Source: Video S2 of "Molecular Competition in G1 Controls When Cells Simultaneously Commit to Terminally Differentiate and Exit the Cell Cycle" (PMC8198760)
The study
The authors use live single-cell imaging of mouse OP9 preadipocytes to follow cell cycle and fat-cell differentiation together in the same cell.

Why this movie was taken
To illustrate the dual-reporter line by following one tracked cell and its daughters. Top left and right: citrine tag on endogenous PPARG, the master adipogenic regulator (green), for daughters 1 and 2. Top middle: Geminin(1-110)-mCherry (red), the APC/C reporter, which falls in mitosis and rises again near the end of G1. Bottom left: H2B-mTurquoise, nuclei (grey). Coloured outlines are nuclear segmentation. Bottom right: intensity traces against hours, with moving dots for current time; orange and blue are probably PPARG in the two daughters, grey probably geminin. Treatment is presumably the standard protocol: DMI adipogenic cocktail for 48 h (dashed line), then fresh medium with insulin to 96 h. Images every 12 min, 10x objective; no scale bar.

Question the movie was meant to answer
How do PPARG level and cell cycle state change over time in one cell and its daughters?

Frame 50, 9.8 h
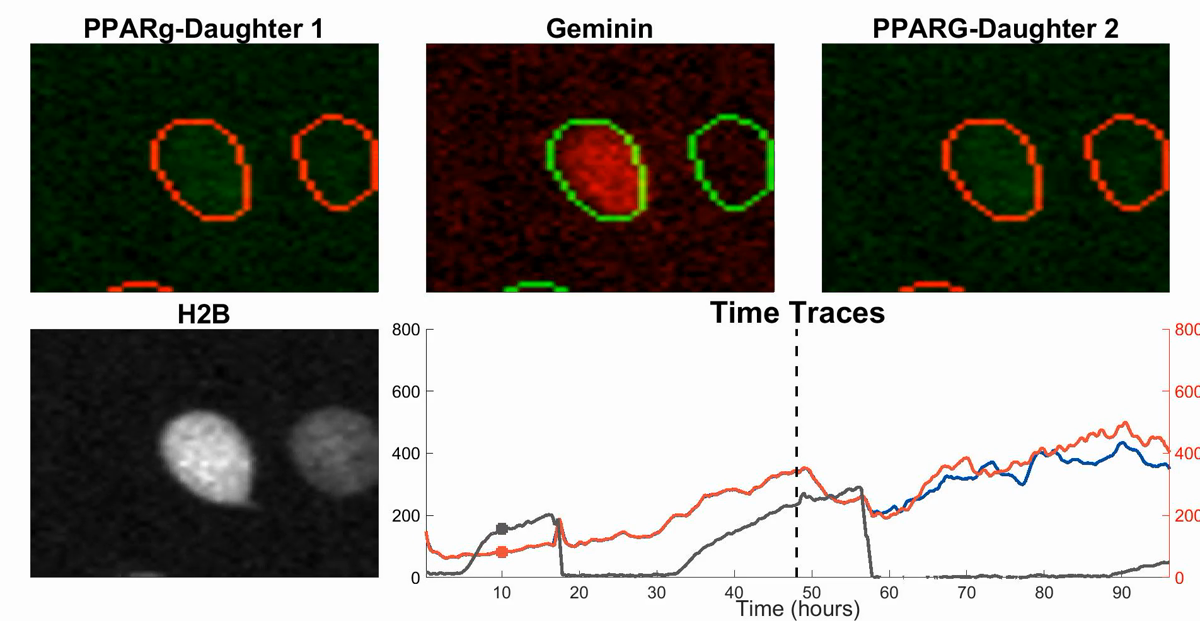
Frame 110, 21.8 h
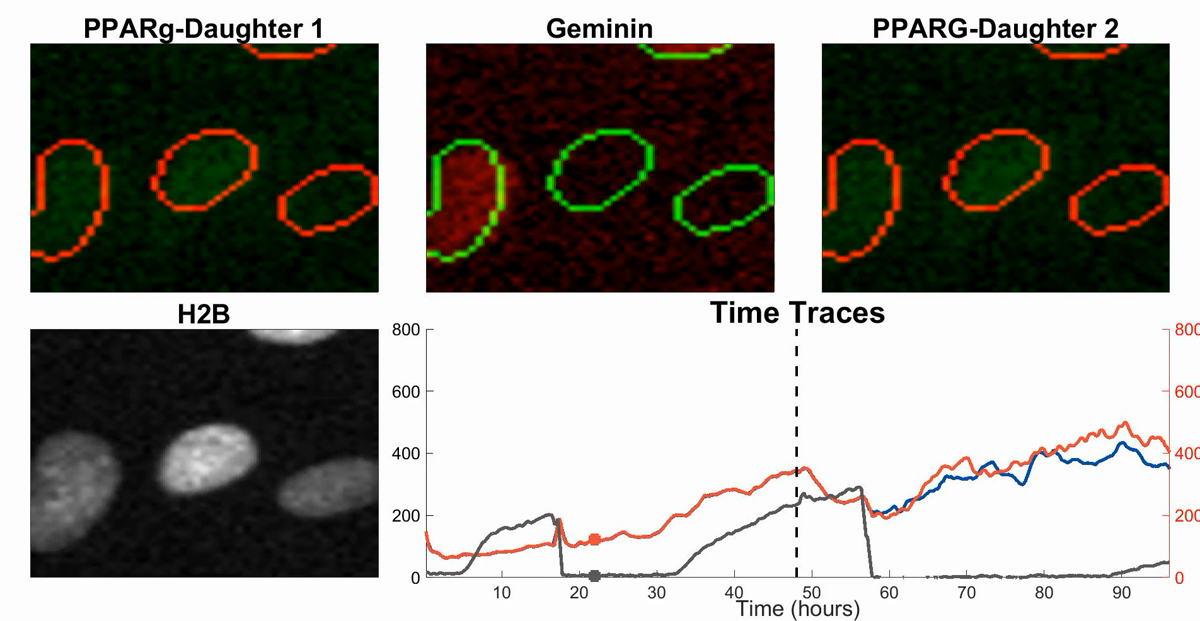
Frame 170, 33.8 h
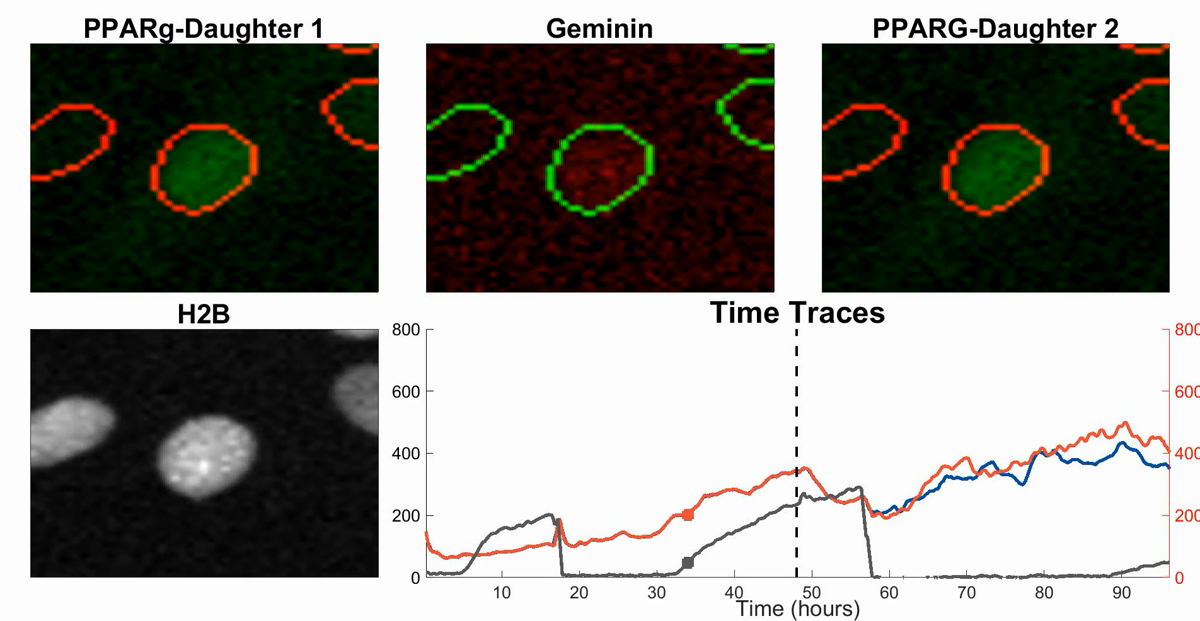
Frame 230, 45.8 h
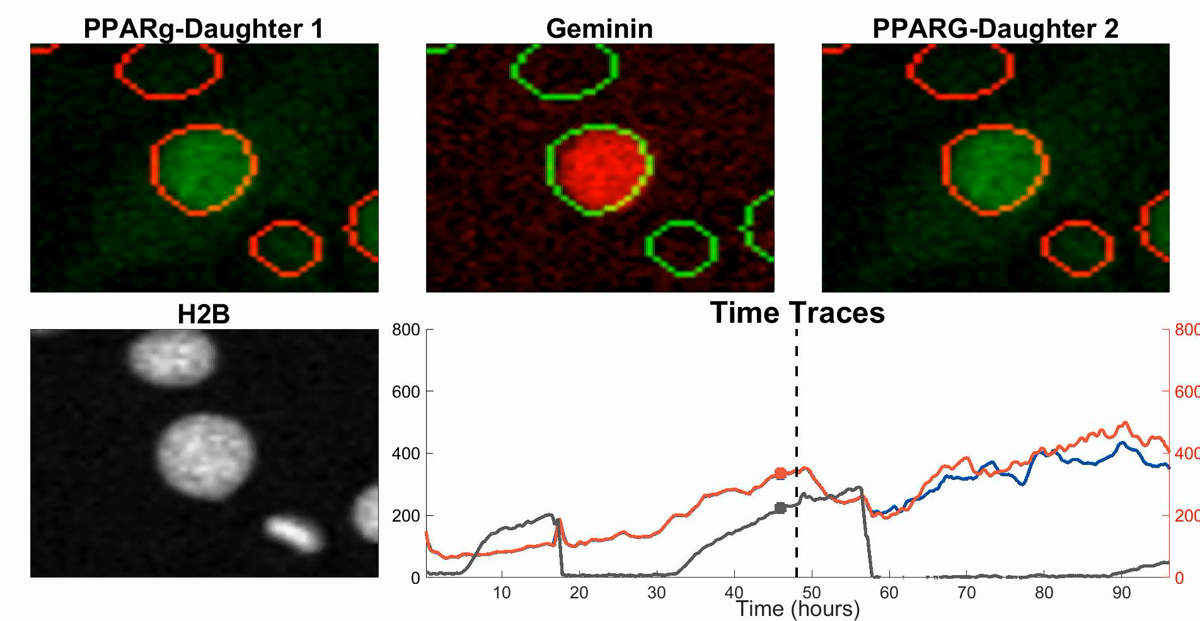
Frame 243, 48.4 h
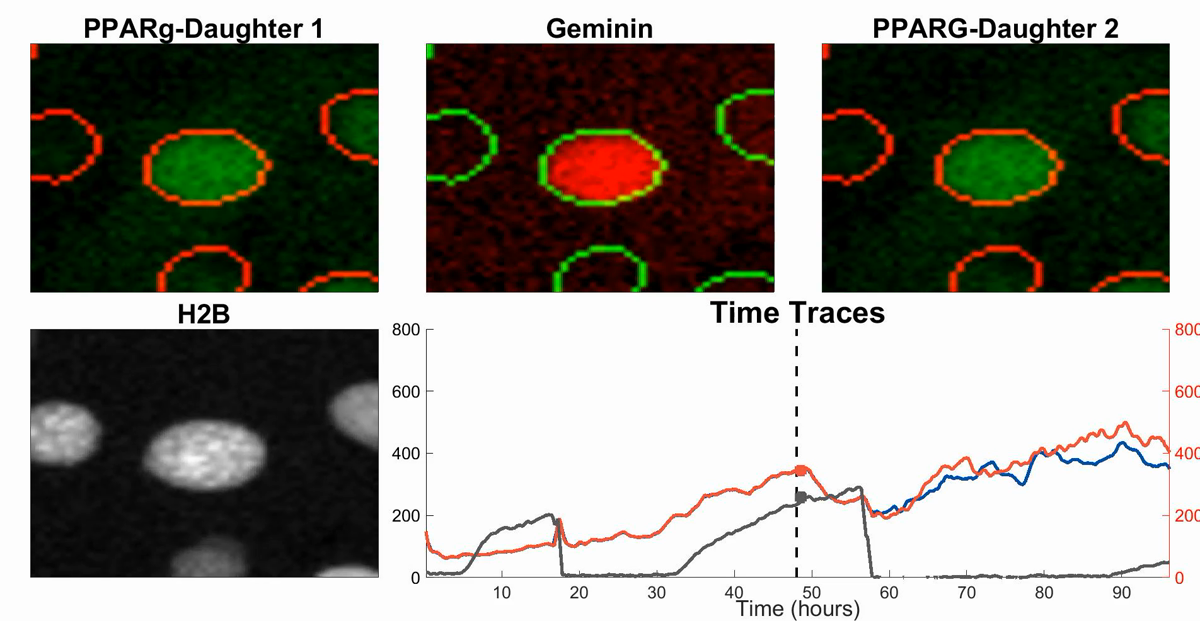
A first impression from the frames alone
S/G2/M doubles in length while PPARG climbs, with no visible block to division. On the trace, geminin is positive from about 5 to 17.4 h in the first cycle and from about 32.5 to 57.4 h in the next, so about 12 h becomes about 24 h. The second geminin rise is also shallower. PPARG rises from about 200 to 345 units during this phase, yet the cell still divides. Adipogenic slowing is usually described as G1 control, so a stretched S/G2 is unexpected. A graded PPARG effect on replication or mitotic entry, replication stress, crowding, or the cocktail itself could each explain it. Cause is inference; the lengthening is seen in one cell only.

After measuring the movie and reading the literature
Late cycle doubles its S-to-division phase
In one tracked fat-cell precursor the time from the start of DNA copying to division went from about 12 to about 24 hours; the paper's supplement plots similarly long late phases in eight of eight example cells without remarking on them, but its other figures mostly show normal lengths, and the cause, including any role of PPARG, is untested.

Tests that could not be run come first: S/G2/M length without cocktail, with PPARG knocked down, or without the 48 h medium change is not in the movies, and I did not find it in the figures viewed. Cause is therefore untested.

The observation holds. Geminin is positive for about 12 h in the first cycle and 24-25 h in the second, in 1 of 1 tracked lineage. Visible mitoses end both phases, and no swap or duplicated frame explains it. G1 also tripled. PPARG rises only until 49 h and falls before division. The other movie's cell does not double (10 to 12 h; 0 of 1).

Opening the remaining figures changed my view. I had called this a rare outlier from Figure S7A, where most phases last 8-15 h. Figure S2A shows a last geminin phase of about 21-35 h in 8 of 8 example cells, by eye. Figure S2C shows the median reporter falling by about 12 h on day 1 and 14 h on day 2, but still rising at 15 h on day 3, with 425 cells. The legend discusses only G1/S timing. So a long late S/G2/M is in the source paper, plotted but not discussed, and sits awkwardly with its statement that the cocktail mainly lengthens G1. Figure S7A sorts by division number and Figure S2C by day; that may explain the disagreement, which I cannot resolve. The Figure S2A cells are chosen examples, so frequency is unknown, and Figure 2E shows no clear 24 h phase.

PPARG as the cause is not supported. Low-PPARG cells lengthen at least as much in Figure S7A, and timing is similar by fate in Figure S2B. Neither measures PPARG during the phase, so it is disfavoured, not excluded (about 0.15). Slow late cycling from medium, drugs or crowding is my choice (about 0.6).

One detail is not in the paper's text that I read. Nuclear growth accelerates at 48.8 h (bootstrap 47.8-49.8 h), at the medium change. Against reading this as release: growth also rose at 38-42 h, the other cell shows a plateau without a marked change at its end, and one Figure S2A cell divides at about 45 h. It remains one cell, a lead only.

Outside the source, the nearest opened paper shows that S/G2 needs continued mitogen and CDK4/6 activity, with exit rather than a stretched phase.

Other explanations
(1) Graded PPARG or p21 slowing of S/G2: about 0.15. For: PPARG rises with the long phase to 49 h, falls before mitosis; PPARG upregulates p21 in the paper. Against: PPARG-low cells lengthen at least as much in Fig S7A; similar timing by fate in S2B; second movie has a modest PPARG rise with little lengthening. Not decisive: those are end-fate classes, and no figure gives S/G2/M duration after PPARG knockdown (Fig 3A gives only % in S/G2/M). (2) Replication stress or G2 checkpoint: about 0.15; no marker, and both mitoses look orderly. (3) Direct DMI effect: not separable from medium depletion here. (4) Artefact of reporter, tracking or imaging light: below 0.1. Two mitoses are seen; reporter offset at G1/S is 1-2 h at most. Phototoxicity untested.

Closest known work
Nearest: PMC8198760 (source, opened). Fig S2A/C show the same kind of long late S/G2/M in the same reporter system, uncommented; Fig S7A shows only a small average shift. Left as new: the text does not discuss the late lengthening, and the nuclear-growth hinge near the medium change was not found in it (n = 1). PMC10338338 (opened passages): losing mitogen or CDK4/6 activity in S/G2 makes cells exit unless mitosis comes first; differs in outcome and cell context. PMC7253553 (opened passages): 3T3-L1 in cocktail, 31-33% G2/M at 24-48 h; population data, no durations. PMC9388110 (opened passages): related live imaging, dense plating to limit division; no S/G2/M durations in passages read. PMC4202296 (search result only): longer FUCCI S/G2/M after radiation.

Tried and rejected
My first filing called this a rare outlier from Fig S7A; Fig S2A and S2C, opened since, contradict that as a general statement, so it is withdrawn. Rejected: plot-reading error, threshold choice, repeated frames, track swap. Integrated H2B as DNA content rejected because the panel is autoscaled. A swelling step at the medium change is not favoured (growth is progressive), but no usable neighbour nucleus served as control. Neighbours' geminin durations cannot be measured in the crop. S versus G2 could not be split.

